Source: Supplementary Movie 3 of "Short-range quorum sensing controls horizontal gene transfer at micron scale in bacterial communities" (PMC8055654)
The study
The authors grow mixed communities of signal-producing and signal-receiving Bacillus subtilis (PY79 background) as monolayers in microfluidic chambers, and compare how different quorum-sensing systems act in space.

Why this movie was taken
It shows the RapP-PhrP system, native to B. subtilis, in which the peptide signal is taken up by cells before it is sensed. Producers carry the whole system and constitutive BFP (shown in cyan); receivers carry only the genes for reception and constitutive RFP (red). Both carry a YFP reporter (yellow) that is expressed on sensing the signal. Rows, top to bottom: BFP and RFP; BFP and YFP; YFP alone. The two columns appear to be two separate chambers (not stated). Chambers are 100 × 60 × 0.83 µm, kept at 37 °C, and open on one side into a channel of flowing medium. Cells grew for 36–48 h before imaging. Printed clock: 0 h 0 min to 12 h 50 min. No scale bar.

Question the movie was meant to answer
Which cells express the YFP reporter, where are they relative to the producers, and does this change over time?

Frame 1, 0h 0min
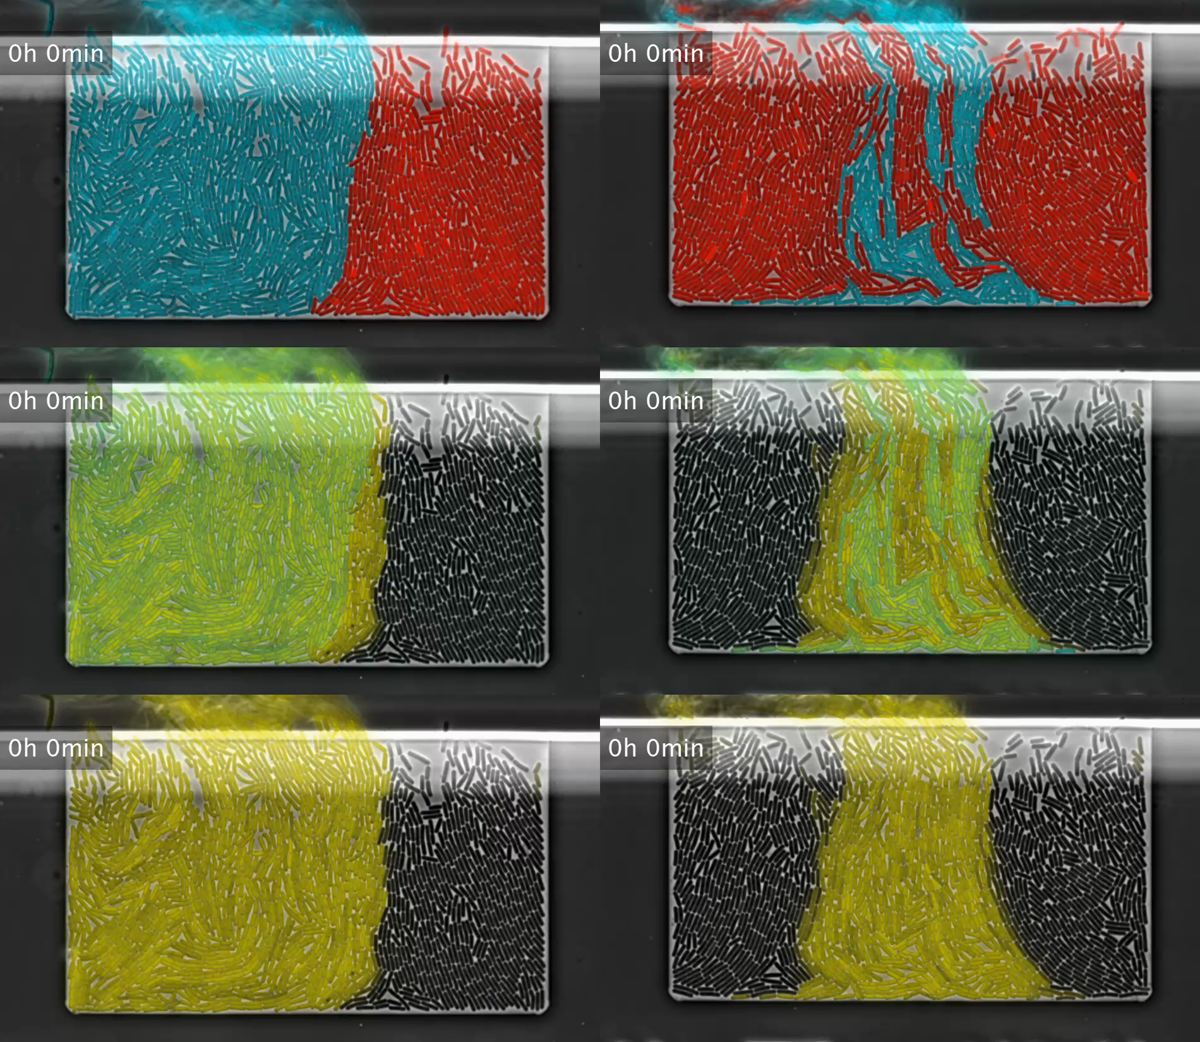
Two *B. subtilis* strains share a growing monolayer fed from one open side. Producers secrete the PhrP precursor, which is processed outside the cell. From other work, the oligopeptide permease Opp imports the mature peptide [PMC10569065], which then binds RapP inside the cell and stops it inhibiting its targets, ComA and Spo0F [PMC6123732]; here the YFP reporter reads out that release. Because every cell with Opp also removes peptide, responding or not, uptake could limit how far the signal travels, and flow in the channel could carry it away too. The experiment tests that reach.

Signalling is already established after the earlier growth. Nearly all producers express YFP, so they sense their own peptide, although a few at the thin edge of the lineage along the back wall look weaker. Receivers respond only close to producers: beside the main interface the band is roughly 5–9 µm wide over most of its length (scaled from the 100 µm chamber) and thinner at the mouth, while receivers beyond it are dark. In the mixed chamber, receiver lanes threaded between producer lanes are all on, whereas receivers on the outside respond only in a similar rim. Dark cells carry the same reception genes, so they probably lack signal. Growth pushes lineages out of the mouth as streams, so some YFP could also be inherited by cells displaced from the interface; one frame cannot separate this from local sensing.

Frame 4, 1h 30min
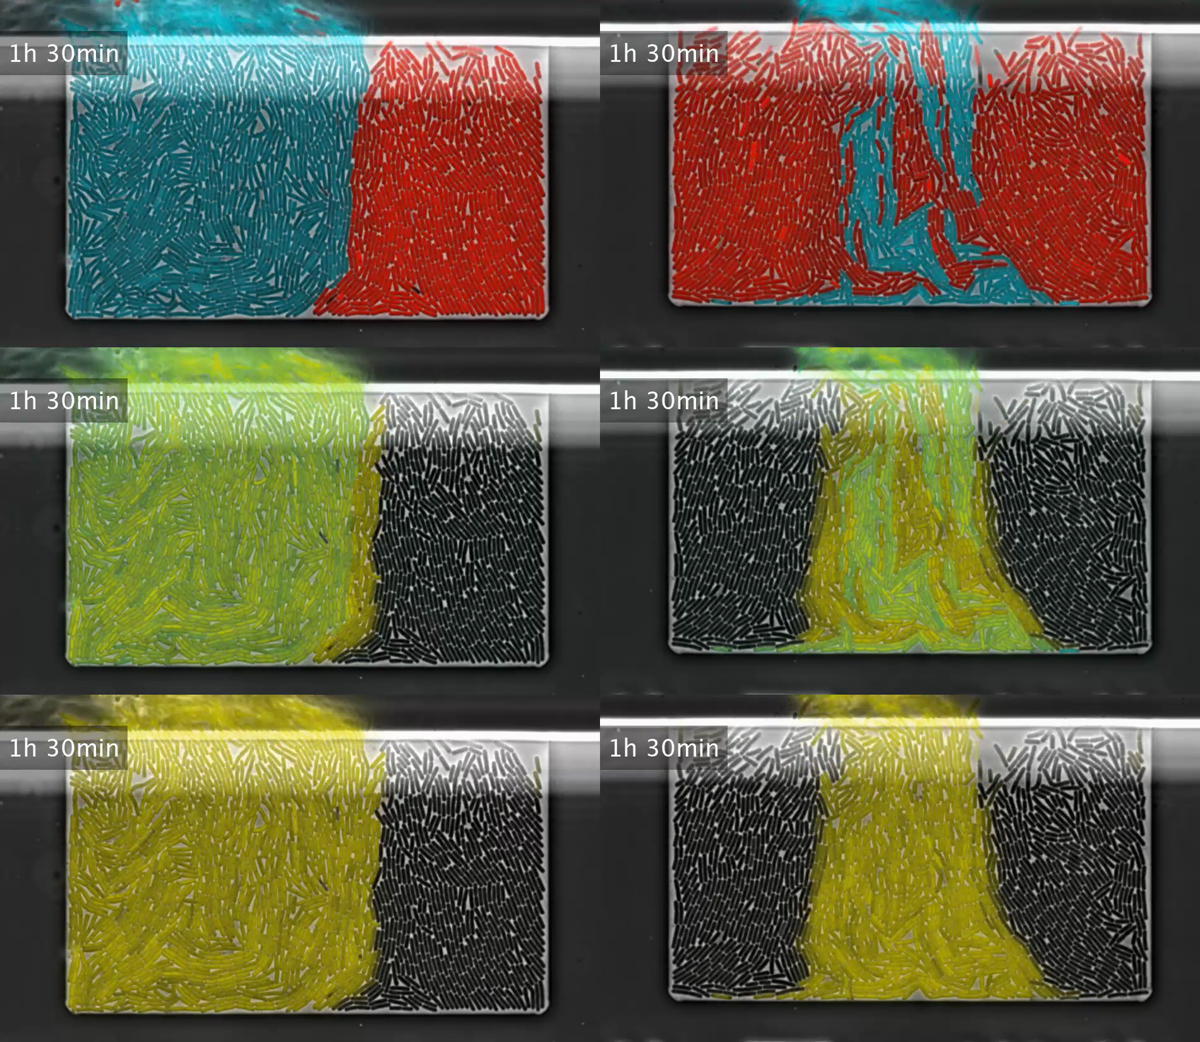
Receivers keep responding only beside producers, and at the main interface their response thins slightly instead of spreading. In both chambers producers remain YFP-positive and distant receivers stay dark. Along the middle and deeper part of the main interface the producers' edge hardly moves, while the responding band narrows from about 6–7 to 5–6 µm, so nothing here suggests that PhrP is accumulating. Secretion is probably balanced by uptake and by loss to the channel, and dark receivers may be growing in as bright ones leave.

In the mixed chamber, expansion from the closed end carries cells a few micrometres toward the mouth and breaks up some thin producer lanes. Receivers around the broken lanes still carry YFP, either because peptide crosses these short gaps or because earlier YFP has not yet been diluted.

The clock jumps from 0h 20min to 1h 30min in one step, yet cells change no more in it than in the 10-minute steps before, so the interval is probably 30 minutes, too short to separate the two. Isolated dark cells among the producers are unexplained, possibly dead.

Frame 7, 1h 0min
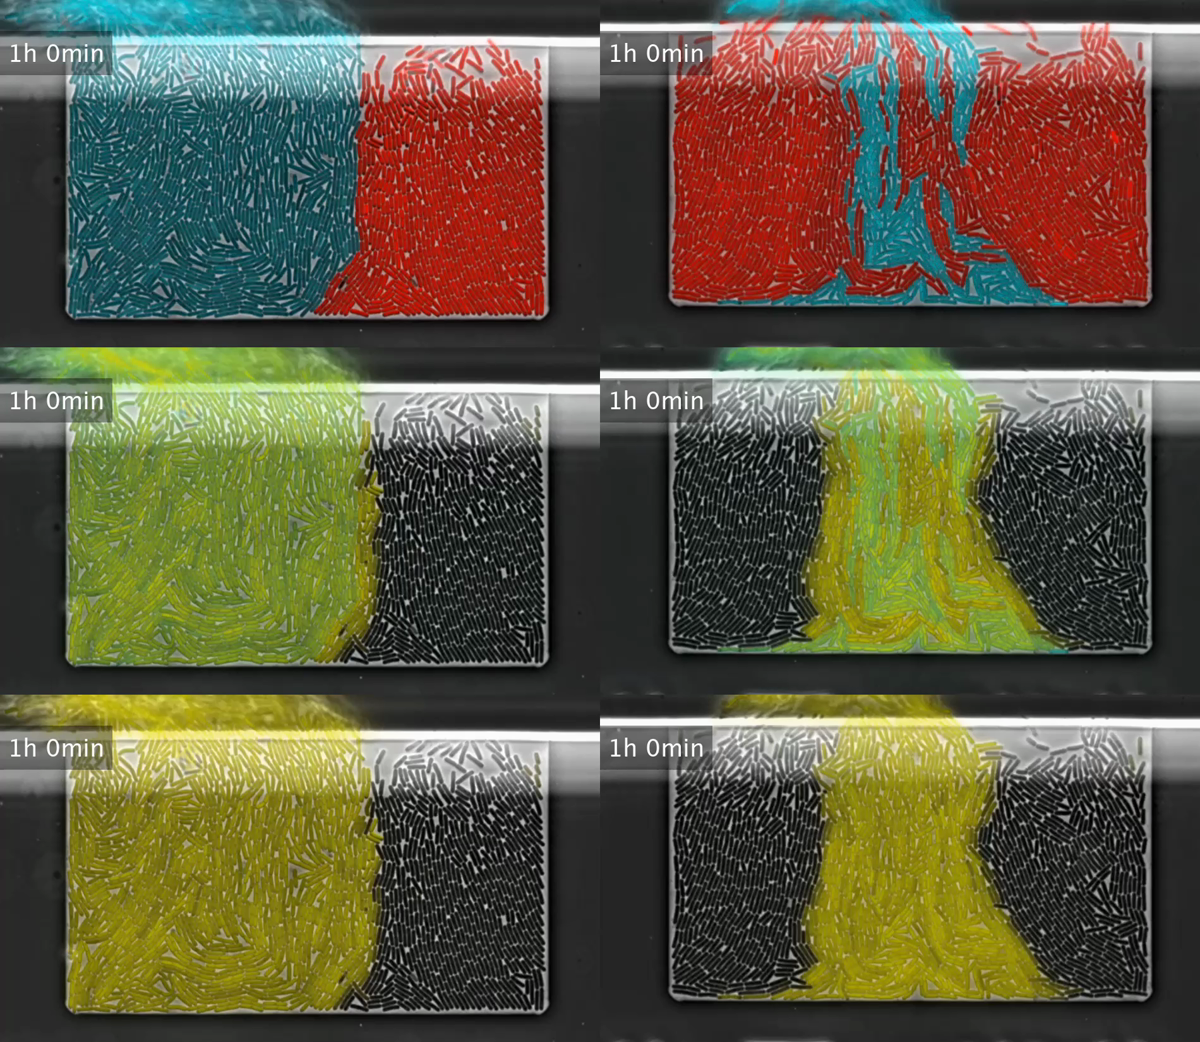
The receivers keep a short-range response, but its edge is uneven because growth reshuffles cells faster than reporter output may adjust. Along the main interface the YFP-positive band thins by about another micrometre, to 4–5 µm; near the mouth it breaks, so some dark receivers sit almost against producers.

In the mixed chamber, expansion carries the tail of an outer producer lane several micrometres mouthward. Beside that tail, the YFP boundary moves inward by about 3–5 µm, bringing dark receivers close to producers. Probably these cells arrived recently and have not yet accumulated mature YFP, or a thin lane so near the flow supplies too little PhrP. Mere proximity to a producer is therefore not always enough.

The clock reads 1h 50min, then 1h 0min, which fits hours being rounded up from the half-hour. This interval spans 30 min, too little time to judge long-term stability.

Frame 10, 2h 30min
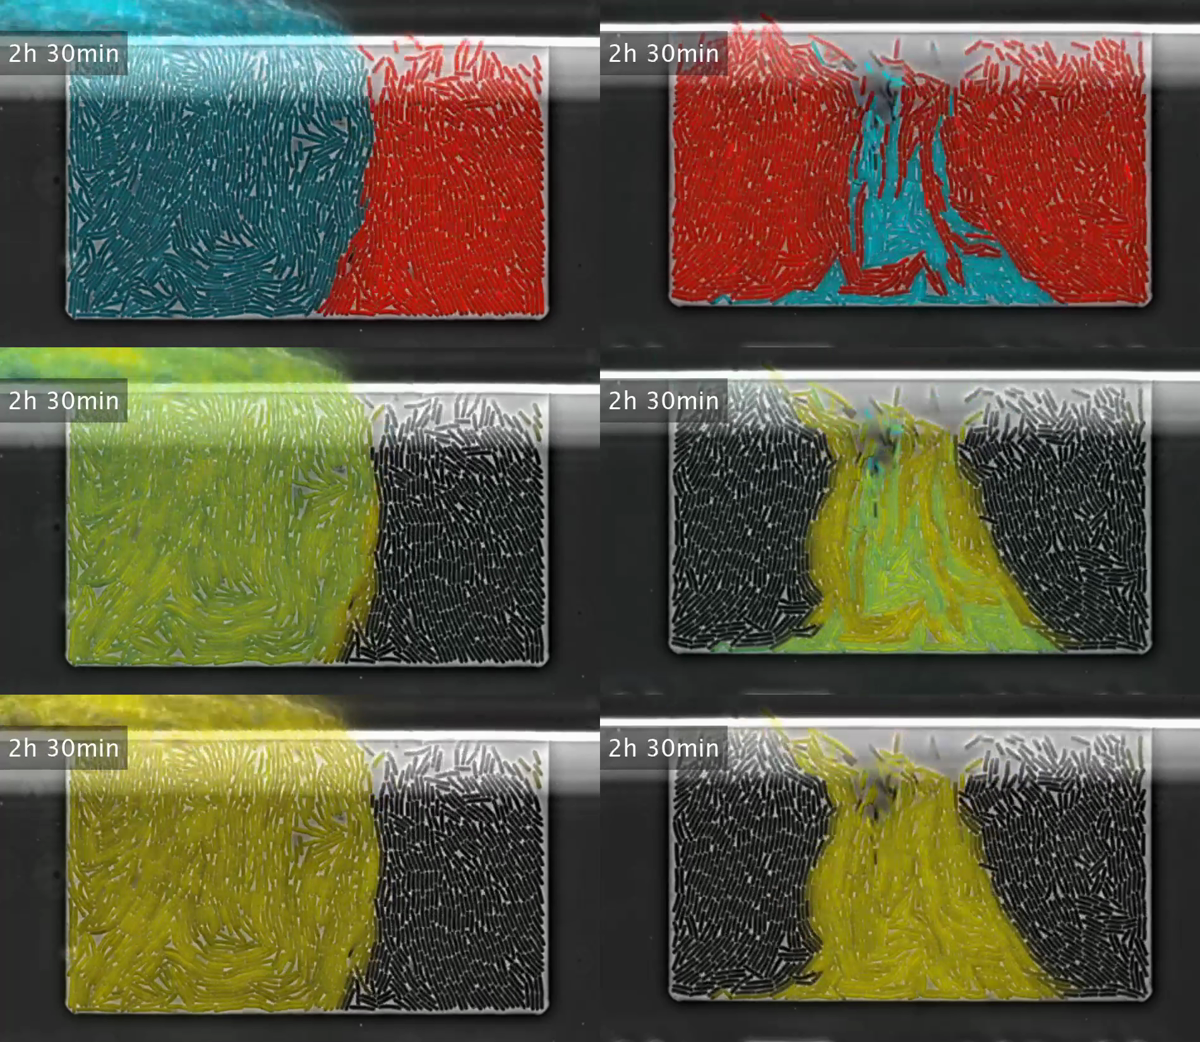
The receivers' response pattern travels with their growth, while loss of cells at the mouth leaves it largely intact. In the mixed chamber, the outer producer lane is pushed out, and the notch of dark receivers beside its tail travels mouthward with it, by roughly 15–20 µm in 20 minutes. This supports the idea that displacement, besides local PhrP supply, shapes the YFP boundary.

The mixed stream outside the mouth then vanishes within one 10-minute step, probably torn off by flow. Receivers deeper inside keep their YFP, as expected if nearby producers sustain it, though stored YFP could also persist that long. A few cells in one producer lane near the mouth look dark or blurred in both BFP and YFP; motion between exposures or lysis could explain this, so it is not evidence of reduced signalling.

At the main interface, producers push receivers aside nearer the mouth while receivers advance deeper in. The responding band narrows and widens accordingly, but does not spread. The clock jump again fits half-hour rounding, so this interval is 30 minutes.

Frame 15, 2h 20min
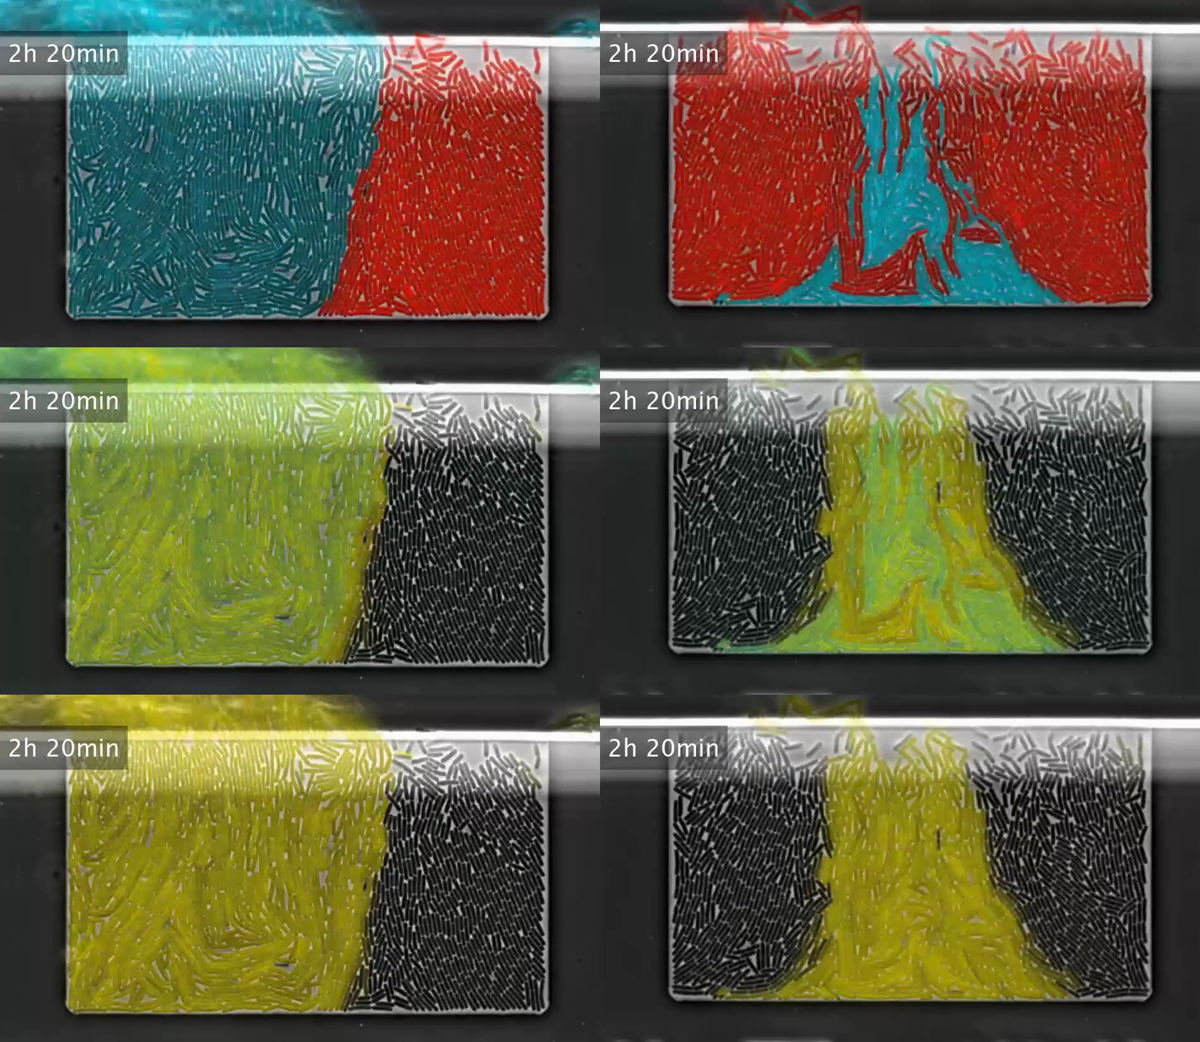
Short-range signalling keeps pace with the flow of growing cells and still does not spread. At the main interface, the producer bulge is carried out toward the mouth, leaving a straighter, slanted border. YFP-positive receivers still form a band only a few micrometres wide along it, thinnest near the mouth.

In the mixed chamber, producers wedged against the back wall expand toward the mouth, and only a thin rim of responding receivers borders them. One outer producer lane is largely expelled or broken up, yet receivers beside it stay YFP-positive, some about 10 µm from the remaining central producers. Those producers' PhrP may reach them, but YFP made beside the lost lane and not yet diluted by growth could explain this equally well.

The dark, blurred patch at the mouth shrinks and is replaced by YFP-positive cells, so it marked no lasting loss of signalling. The clock rollback again fits half-hour rounding; this interval is 50 minutes.

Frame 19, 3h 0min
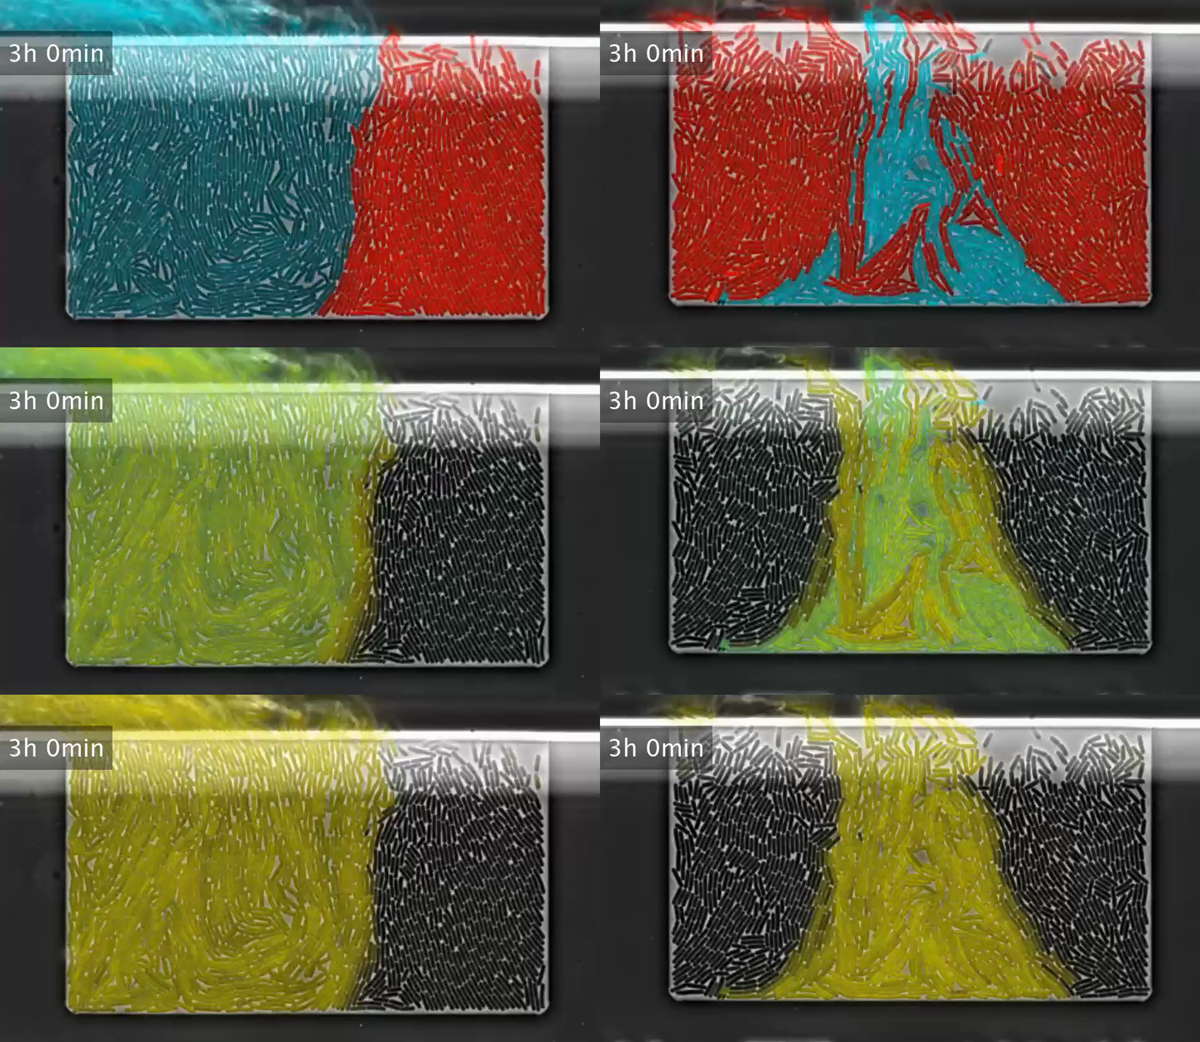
The signal's reach stays short, and the response border follows the moving cells, with some lag. At the main interface receivers advance about 4–5 µm into the producers in the half nearer the mouth, leaving a producer bulge at the exit. The YFP edge moves by only about half as much, so the responding band there widens to roughly 4 µm. Receivers from the wider band deeper in were probably carried mouthward with their YFP, though new induction would look similar.

In the mixed chamber, dim receivers next to the producers along the back wall now reach roughly 10 µm farther toward the mouth. This intermediate brightness shows the response is graded at the edge, but either weak PhrP supply or dilution of older YFP could produce it. Beside the nearly lost outer lane, receivers remain YFP-positive, so the two explanations left open there still stand. The thin producer tip at the wall remains weak in YFP; neighbouring receivers may drain its peptide.

Allowing for clock rounding, this interval is 40 minutes.

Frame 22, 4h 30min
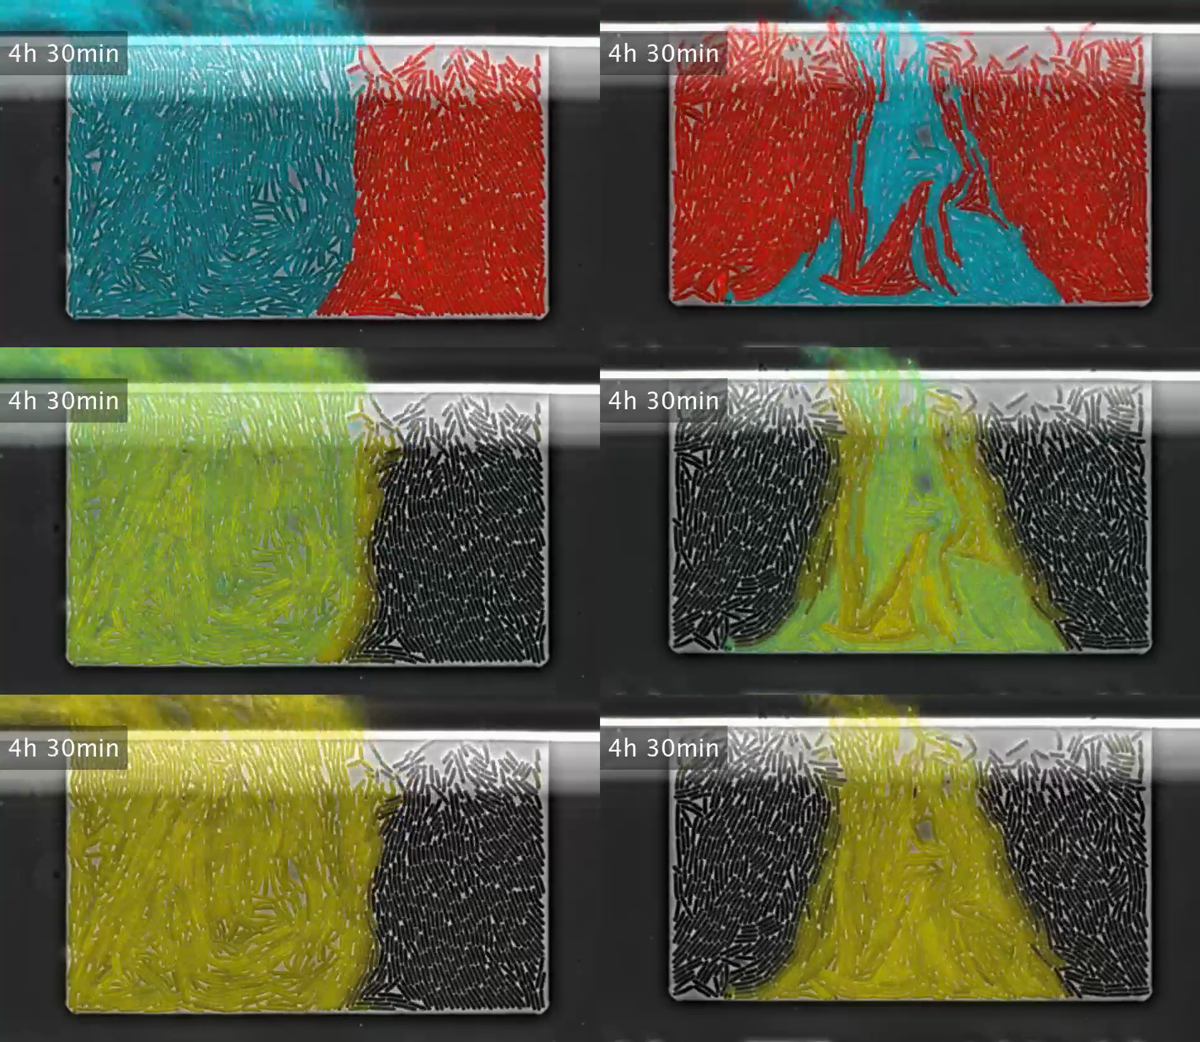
Responding receivers now replace the producers at the mouth of the main interface, which favours displacement of YFP-bearing cells over a farther-reaching signal. The producer bulge is expelled between 10 and 20 minutes into the interval, and receivers fill the 4–5 µm it vacates. The outer YFP edge hardly moves, so the band widens to about 6–7 µm there without spreading into dark receivers. Bright and dark cells mix in this loosened region, suggesting that YFP partly records where each cell came from, though fresh PhrP sensing may contribute.

In the mixed chamber, growth carries a YFP-positive receiver island, bordered by a thin producer lane, about 4–5 µm mouthward. The outer response border changes little, so local PhrP supply, stored YFP or both maintain it. A small patch lacking BFP and YFP moves with the central producers and is probably dead cells or a gap, not signal loss.

The clock again rounds up; the interval is 30 minutes.

